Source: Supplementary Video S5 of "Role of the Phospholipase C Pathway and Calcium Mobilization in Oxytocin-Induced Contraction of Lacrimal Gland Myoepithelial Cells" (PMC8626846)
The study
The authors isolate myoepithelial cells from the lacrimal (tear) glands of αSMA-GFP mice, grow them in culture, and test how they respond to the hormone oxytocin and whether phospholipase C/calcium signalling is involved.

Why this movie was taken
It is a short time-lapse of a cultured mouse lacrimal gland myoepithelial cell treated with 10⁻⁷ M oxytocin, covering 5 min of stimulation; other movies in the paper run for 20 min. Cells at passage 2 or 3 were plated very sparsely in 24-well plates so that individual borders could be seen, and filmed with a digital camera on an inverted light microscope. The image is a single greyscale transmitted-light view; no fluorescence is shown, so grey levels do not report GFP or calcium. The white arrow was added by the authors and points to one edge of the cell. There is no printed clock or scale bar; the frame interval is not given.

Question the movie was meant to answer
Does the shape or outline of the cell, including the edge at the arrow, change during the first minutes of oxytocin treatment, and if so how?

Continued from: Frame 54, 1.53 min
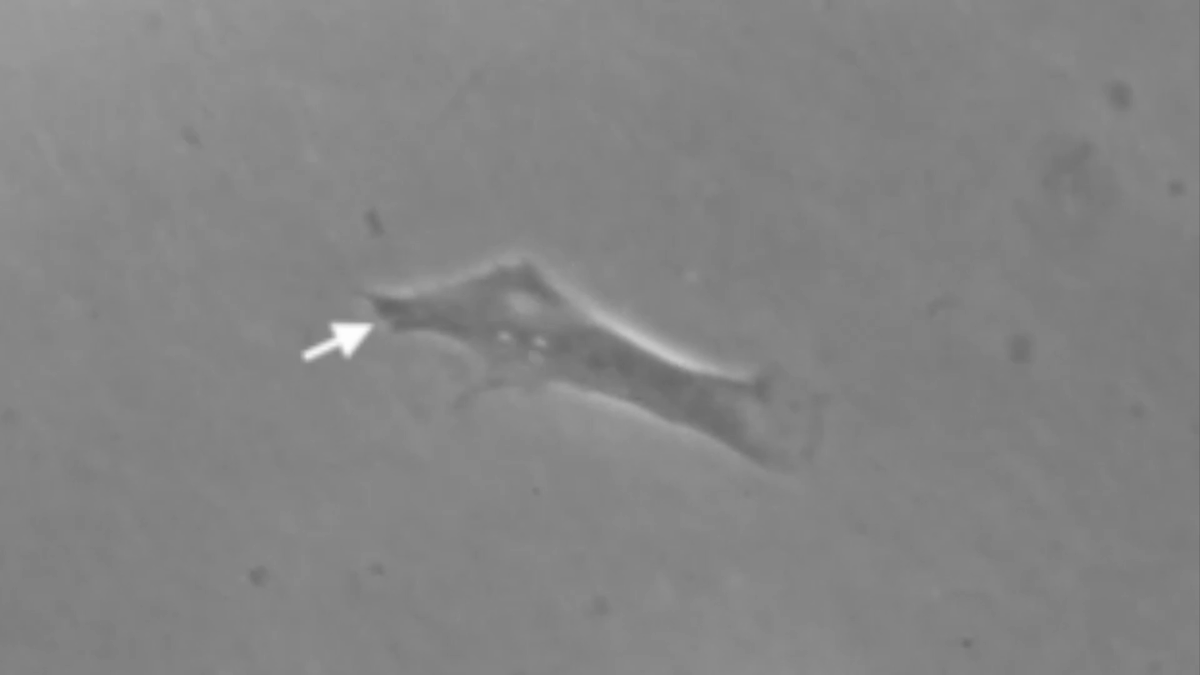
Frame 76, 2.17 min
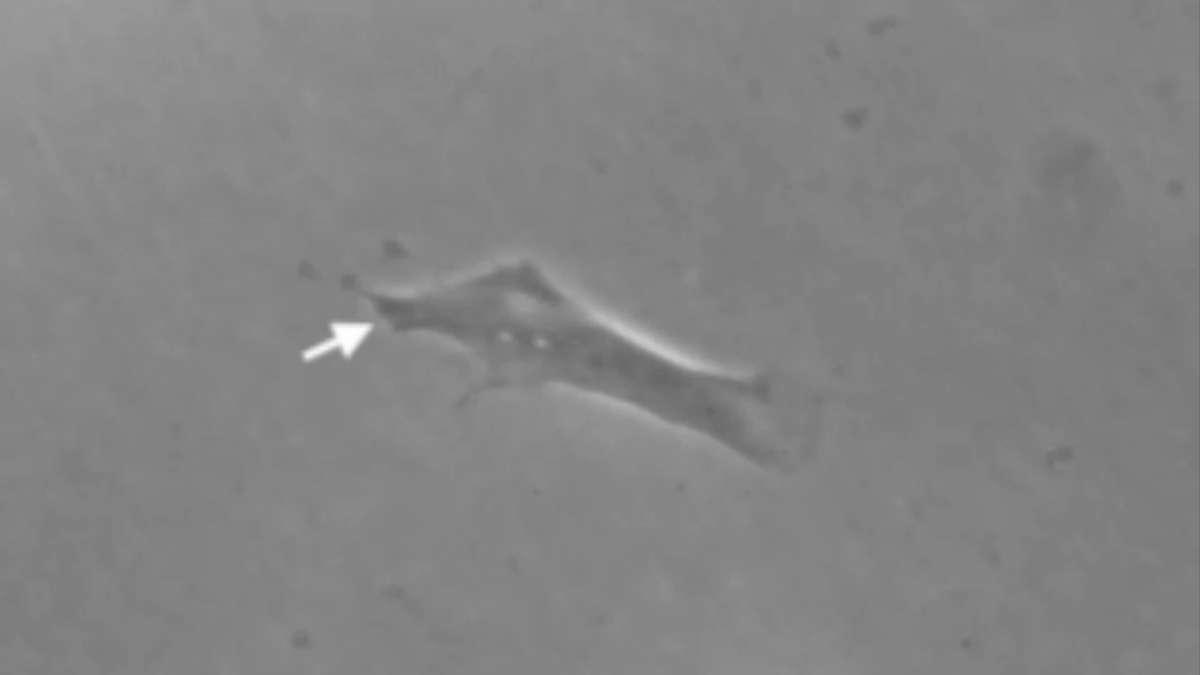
The cell is still holding its overall length, but its blunt end at the arrow has gone on drawing in very slowly. The lower part of that edge has begun to recede behind the fine upper point, and the end now stands about 1% of the cell's length inside its early outline. The upper and distal corners, the nucleus-like body and the root of the flank process keep their places, so the pull is probably being borne by most attachments while this one edge yields. Dark specks now lie just beyond the tip, but they drifted there with the medium and are not a new process or a retraction fibre left behind.

The far lamella is fainter, but traces of its margin reach about as far as before. The extra spot beside the granules has gone, yet the granule farther from the arrow has stayed displaced, so the gap between the pair has widened slightly. Its neighbour has scarcely moved, which argues against the whole cytoplasm being pulled together.

Particles are still moving past, in uneven steps, partly because the recording holds some images for several frames, so the slowing I took for settling medium is not secure. A slow yielding at one edge fits rising tension, but its cause cannot be read from the outline.

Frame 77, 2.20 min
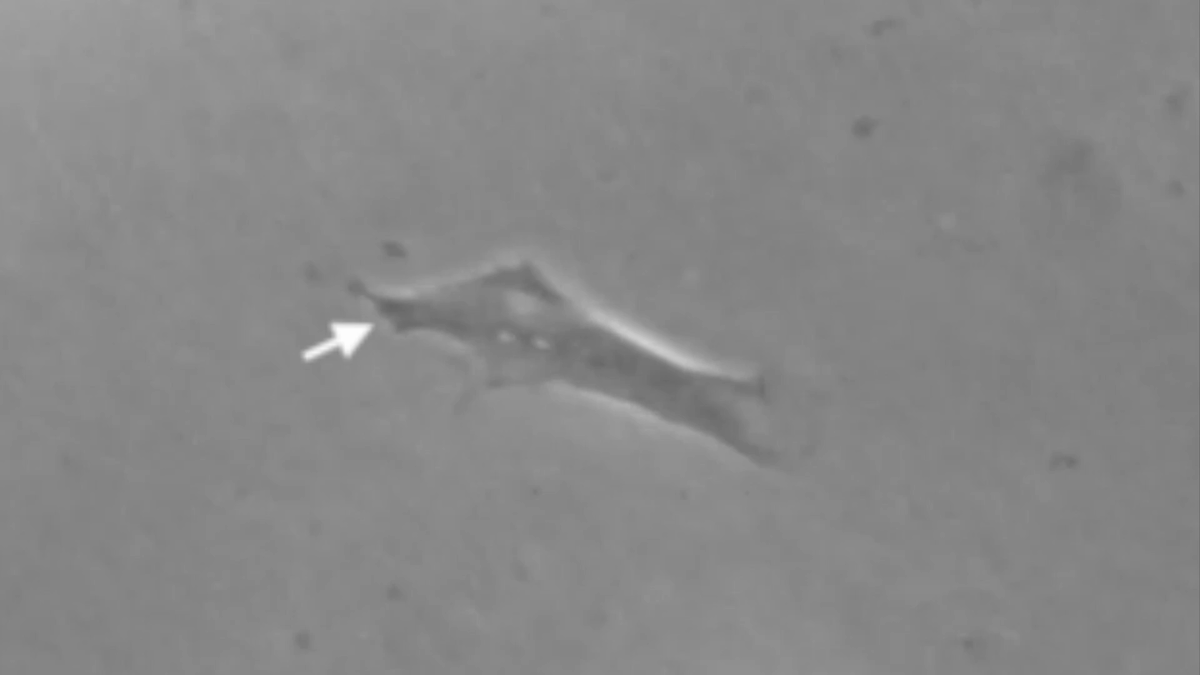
The cell is still balancing its tension without shortening. The blunt end at the arrow, both corners of the concave edge, the nucleus-like body and the paired granules keep their spacing, so neither the end adhesions nor the cytoplasm has visibly yielded to actomyosin pull.

The finest point of the tip now seems to run into a dark knob, as if the cell were extending a process or leaving a retraction fibre. But that knob is one of the drifting specks: it moved toward the cell in step with other loose particles nearby and farther off, while the cell's edge stayed put. It now abuts or overlaps the tip, and whether it has stuck cannot be told.

The flank process and far lamella look fainter, again within their usual variation in contrast. So short an interval adds little about oxytocin, and a rise in tension without shortening would still be invisible here.

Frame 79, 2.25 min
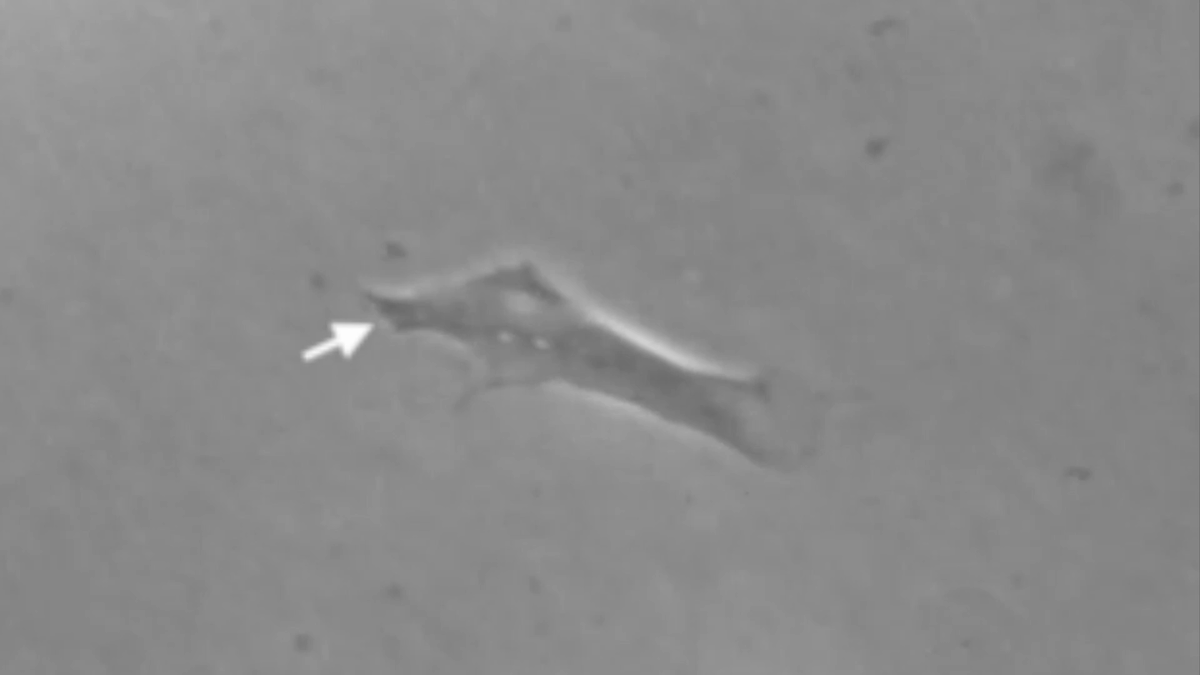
The cell is still holding its length against its own tension, with no contraction in this short interval. Both corners of the concave edge, the nucleus-like body and the paired granules keep their spacing, so actomyosin has neither pulled the ends together nor bunched the cytoplasm.

The tip at the arrow seems to lose its outermost knob and end in a short point, which could be mistaken for a process snapping back. The edge behind it has not moved, however, and the nearest free speck shifted toward the cell as others farther away also drifted. The knob was therefore most likely the speck I described last time, now overlapping the tip; whether it has stuck there still cannot be told.

The far lamella shows its curved margin again at about its former reach, and the flank process is clearer without having lengthened. Both thin regions thus remain spread, giving no sign of an oxytocin-driven retraction so far.

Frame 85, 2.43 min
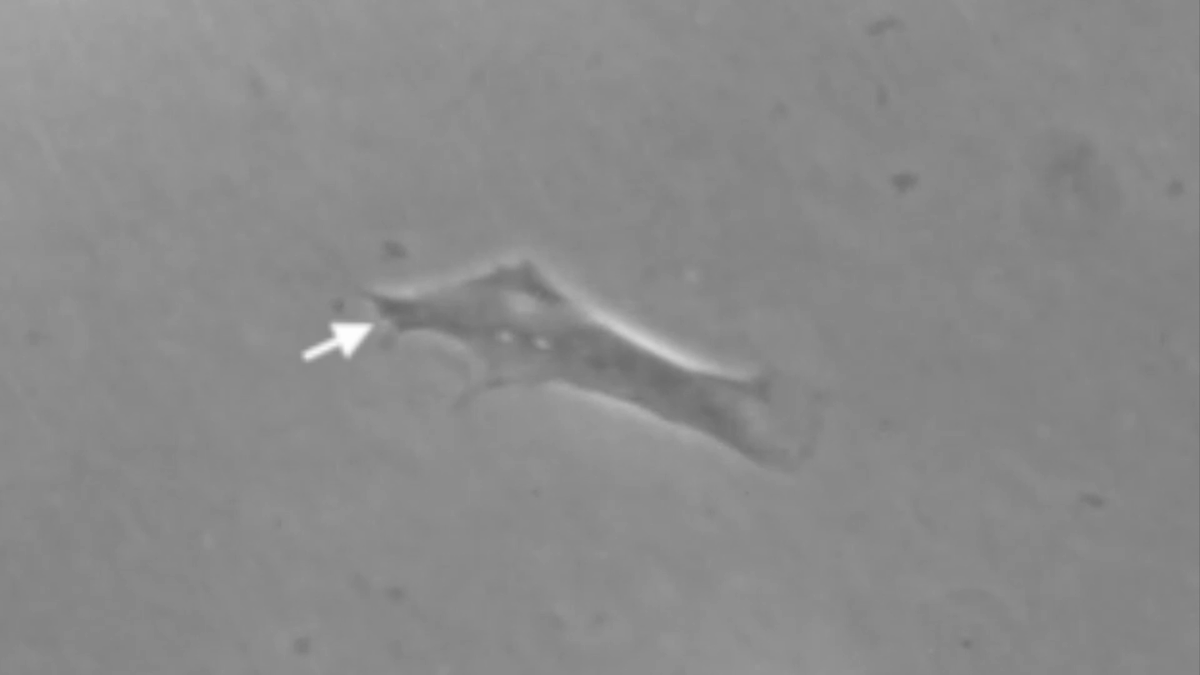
The cell is drawing in a little further at the arrow while the rest of it holds its length. The edge there looks narrower and paler on its lower side. A faint dark spot now sits just below it, displaced in the same direction as the free particles, and is probably the speck that overlapped the tip, now drifting off. But the edge above that spot has also receded slightly, so overlap does not explain all of the narrowing. In total the blunt end stands nearly 1.5% of the cell's length inside its early outline, as if its adhesions were peeling gradually.

The corners of the concave edge, the nucleus-like body and the flank process keep their places, and the far lamella reaches about as far as before. A speck that stays fixed to the dish beyond the far end has not shifted, so the cell has not slipped as a whole.

The yielding is local and slow, as if actomyosin pull exceeded the grip of the weakest adhesions only. Oxytocin could have raised that pull, but an untreated cell might shed an edge in the same way.

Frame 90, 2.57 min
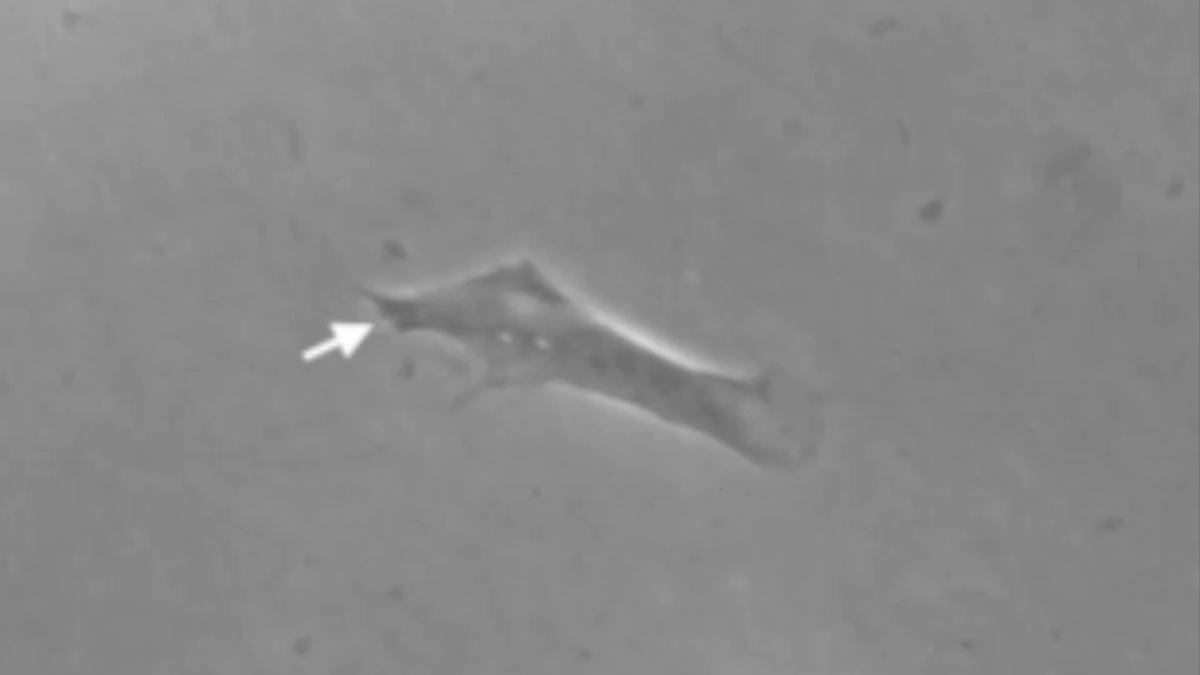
The cell keeps its overall length, but the edge at the arrow has not recovered now that the speck is clear of it. The dark spot that lay just below the tip has moved on past that flank, in step with free particles elsewhere, so it never stuck. With nothing overlapping, the edge is still narrow and its lower corner lies further in than at the start, so the narrowing belongs to the cell. The fine upper point still shows clearly and reaches about as far as at 2.43 min. The adhesions under the lower part of the edge are therefore probably letting go before the one that holds the point.

Both corners of the concave edge, the nucleus-like body and the flank process keep their places. The far lamella's margin looks smoother, but it reaches about as far, so that thin sheet remains spread.

The brief pause of the particles is only a held image, repeated for several frames; it says nothing about the medium settling. Local retraction is now visible, while its link to oxytocin remains an inference.

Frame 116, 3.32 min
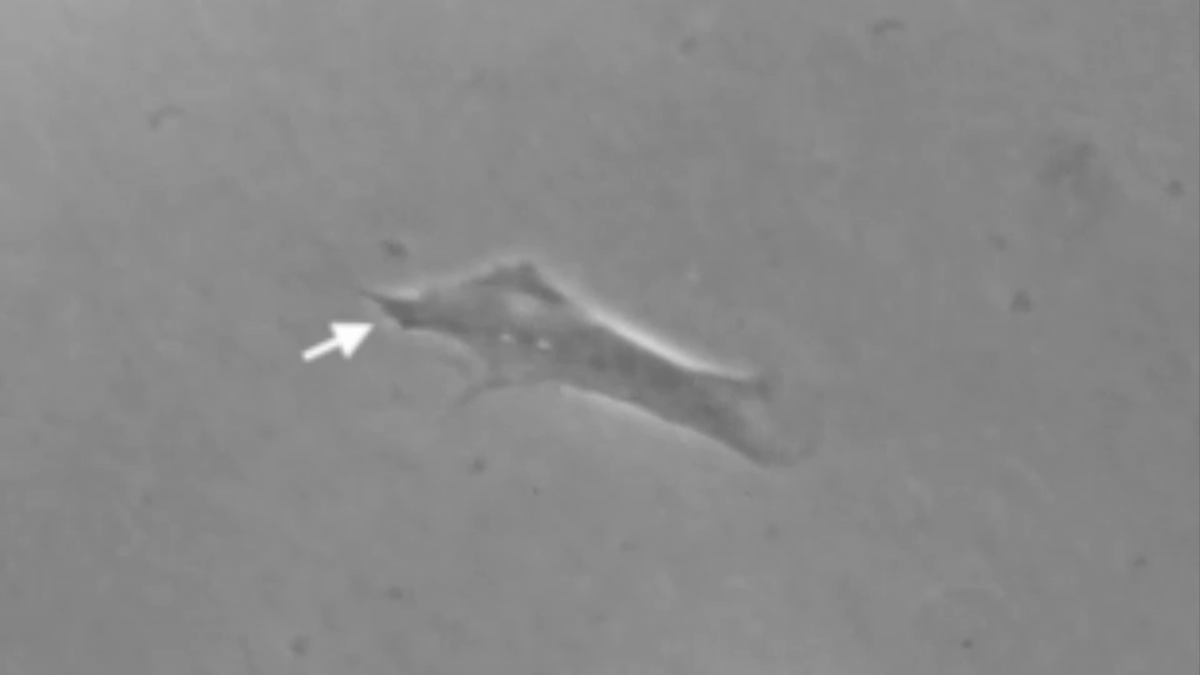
The cell is retracting its edge at the arrow, plainly enough to see over this longer interval, while the rest of it keeps its length. The lower corner has withdrawn and the blunt end is turning into an oblique edge beneath the fine upper point, which still reaches out. The edge stands nearly 3% of the cell's length inside its early outline. Specks fixed to the dish and the upper corner have not shifted, so this is the cell's own movement. Adhesions there are probably peeling under tension, those at the lower corner first. The edge between the tip and the upper corner looks slightly stepped at times and smooth at others, which is flicker rather than ruffling.

The paired granules have both edged away from the arrow, the farther one more, so cytoplasm near this end may be shifting toward the cell body.

The flank process briefly seemed to lengthen and end in a knob, but this was the speck that had passed the tip, now drifting by and on into open medium; the process kept its own length. The far lamella is paler, with traces of its margin at about the former reach.

The retraction fits a contractile response to oxytocin, but the hormone's part cannot be told from the outline.

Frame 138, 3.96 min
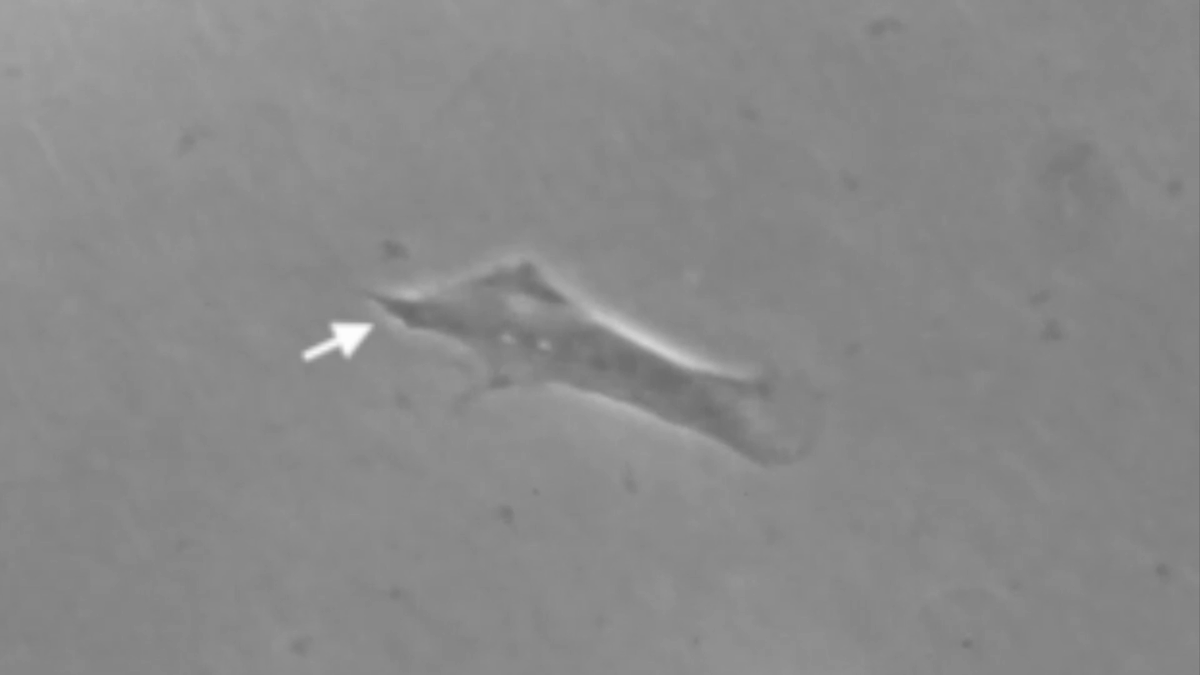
The cell goes on retracting at the arrow, now nearly four labelled minutes into the movie. The lower corner has drawn in so far that the end is an oblique taper running back from the fine upper point, about 3.5% of the cell's length inside its early outline. A bright rim now lines this edge, as would be expected if the retreating margin thickens as it lifts. The upper corner, the nucleus-like body and a speck fixed near the tip keep their places, so the cell as a whole has not slipped.

The far lamella's curved margin is clearer again. Its outer reach is much the same, but its lower rim has probably drawn up toward the cell body, by about 2% of the cell's length since the early frames, so that thin sheet may be yielding a little too.

The dark spot at the root of the flank process might suggest local thickening. But the process keeps its length, and the spot shifts slightly in the direction of the free particles, so it is probably a drifting speck overlapping the cell; another emerged from beneath the cell's image earlier in this interval and drifted away.

Actomyosin pull now seems to exceed what the weaker adhesions can hold, which would suit an oxytocin response without proving it.

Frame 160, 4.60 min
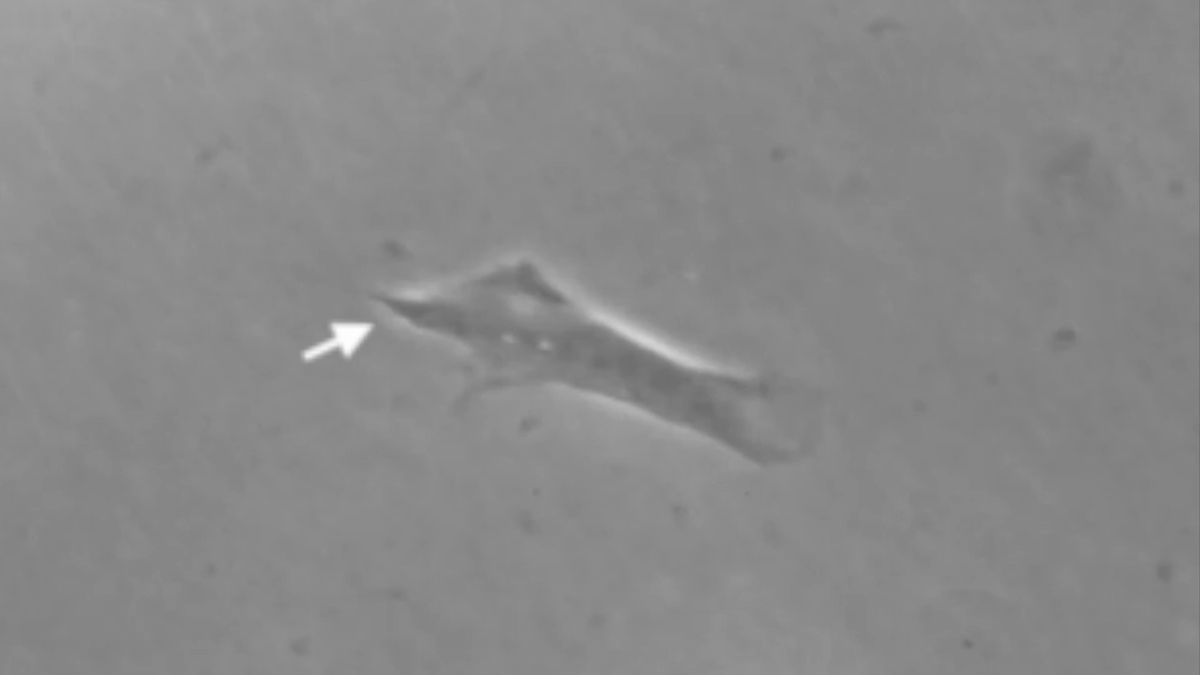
The cell is retracting its end at the arrow faster than before. The lower side has swept back until only a slender, slightly shorter point remains, with a long bright-rimmed slope behind it, about 5% of the cell's length inside the early outline. The advance over this interval is larger than over the previous one of equal length. It is measured against a speck fixed beside the tip and an upper corner that has not moved, so it is neither flicker nor drift. A retreat that speeds up is what would be expected if each adhesion lost throws its load onto those remaining, or if contractile tension is still rising.

The granules have edged further from the arrow, while the nucleus-like body keeps its place. The far lamella, though fainter and more angular, reaches about as far outward as before.

The possible local thickening at the root of the flank process is ruled out. The dark spot there slid off into open medium, in the same general direction as other free particles, leaving a thin, smooth process of unchanged length.

With the labels nearing five minutes, the cell shows a real but local retraction. It fits oxytocin-driven tension overcoming weak adhesions; an untreated cell would be needed to say so firmly.

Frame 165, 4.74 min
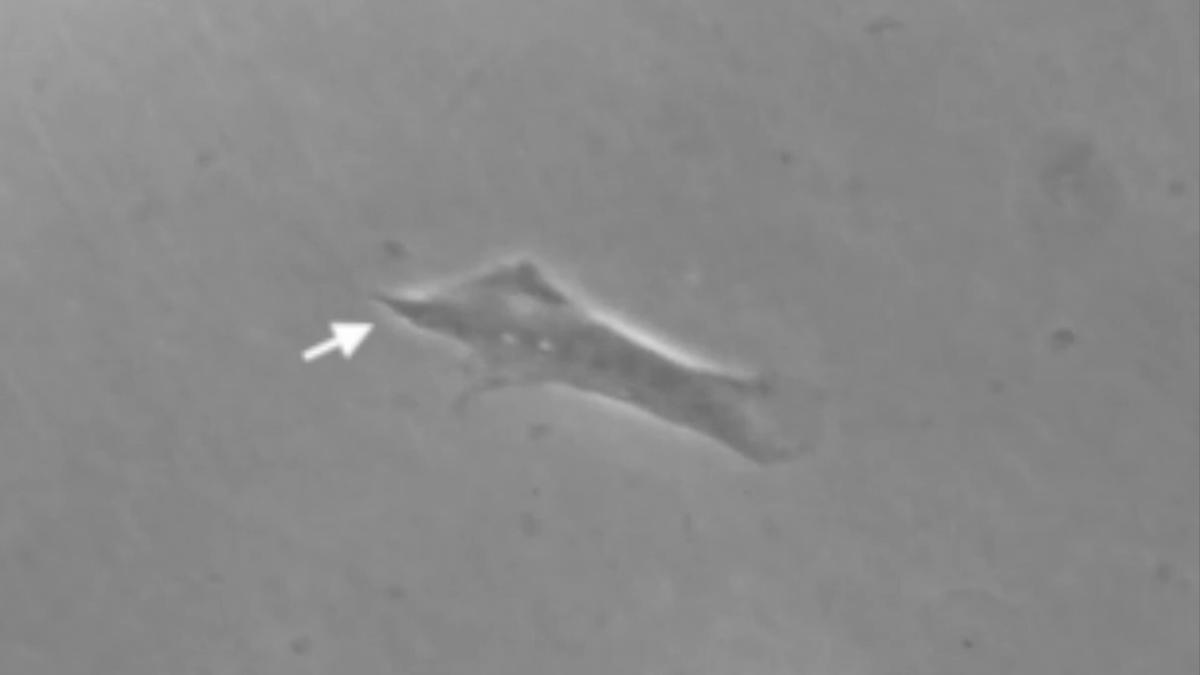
The cell keeps its retracted shape at the arrow, and any further withdrawal in this short interval is too small to judge by itself. The slender point and the oblique slope behind it remain as they were at 4.60 min, perhaps a trace further in, and have not sprung back toward the blunt edge of the early frames. The loss of the lower corner is thus lasting, not a passing loss of contrast. The upper corner, the nucleus-like body, the paired granules and the flank process keep their places over these few seconds. The far lamella is fainter, but traces of its margin reach about as far as before.

The speck that slid off the flank process has moved a little farther along below the cell, as other free particles drift the same way, which again fits passive transport by the medium.

Late in the labelled recording, the cell shows a sustained local retraction without shortening of its whole body. Adhesions at the other end and along the flanks are probably still carrying the load.

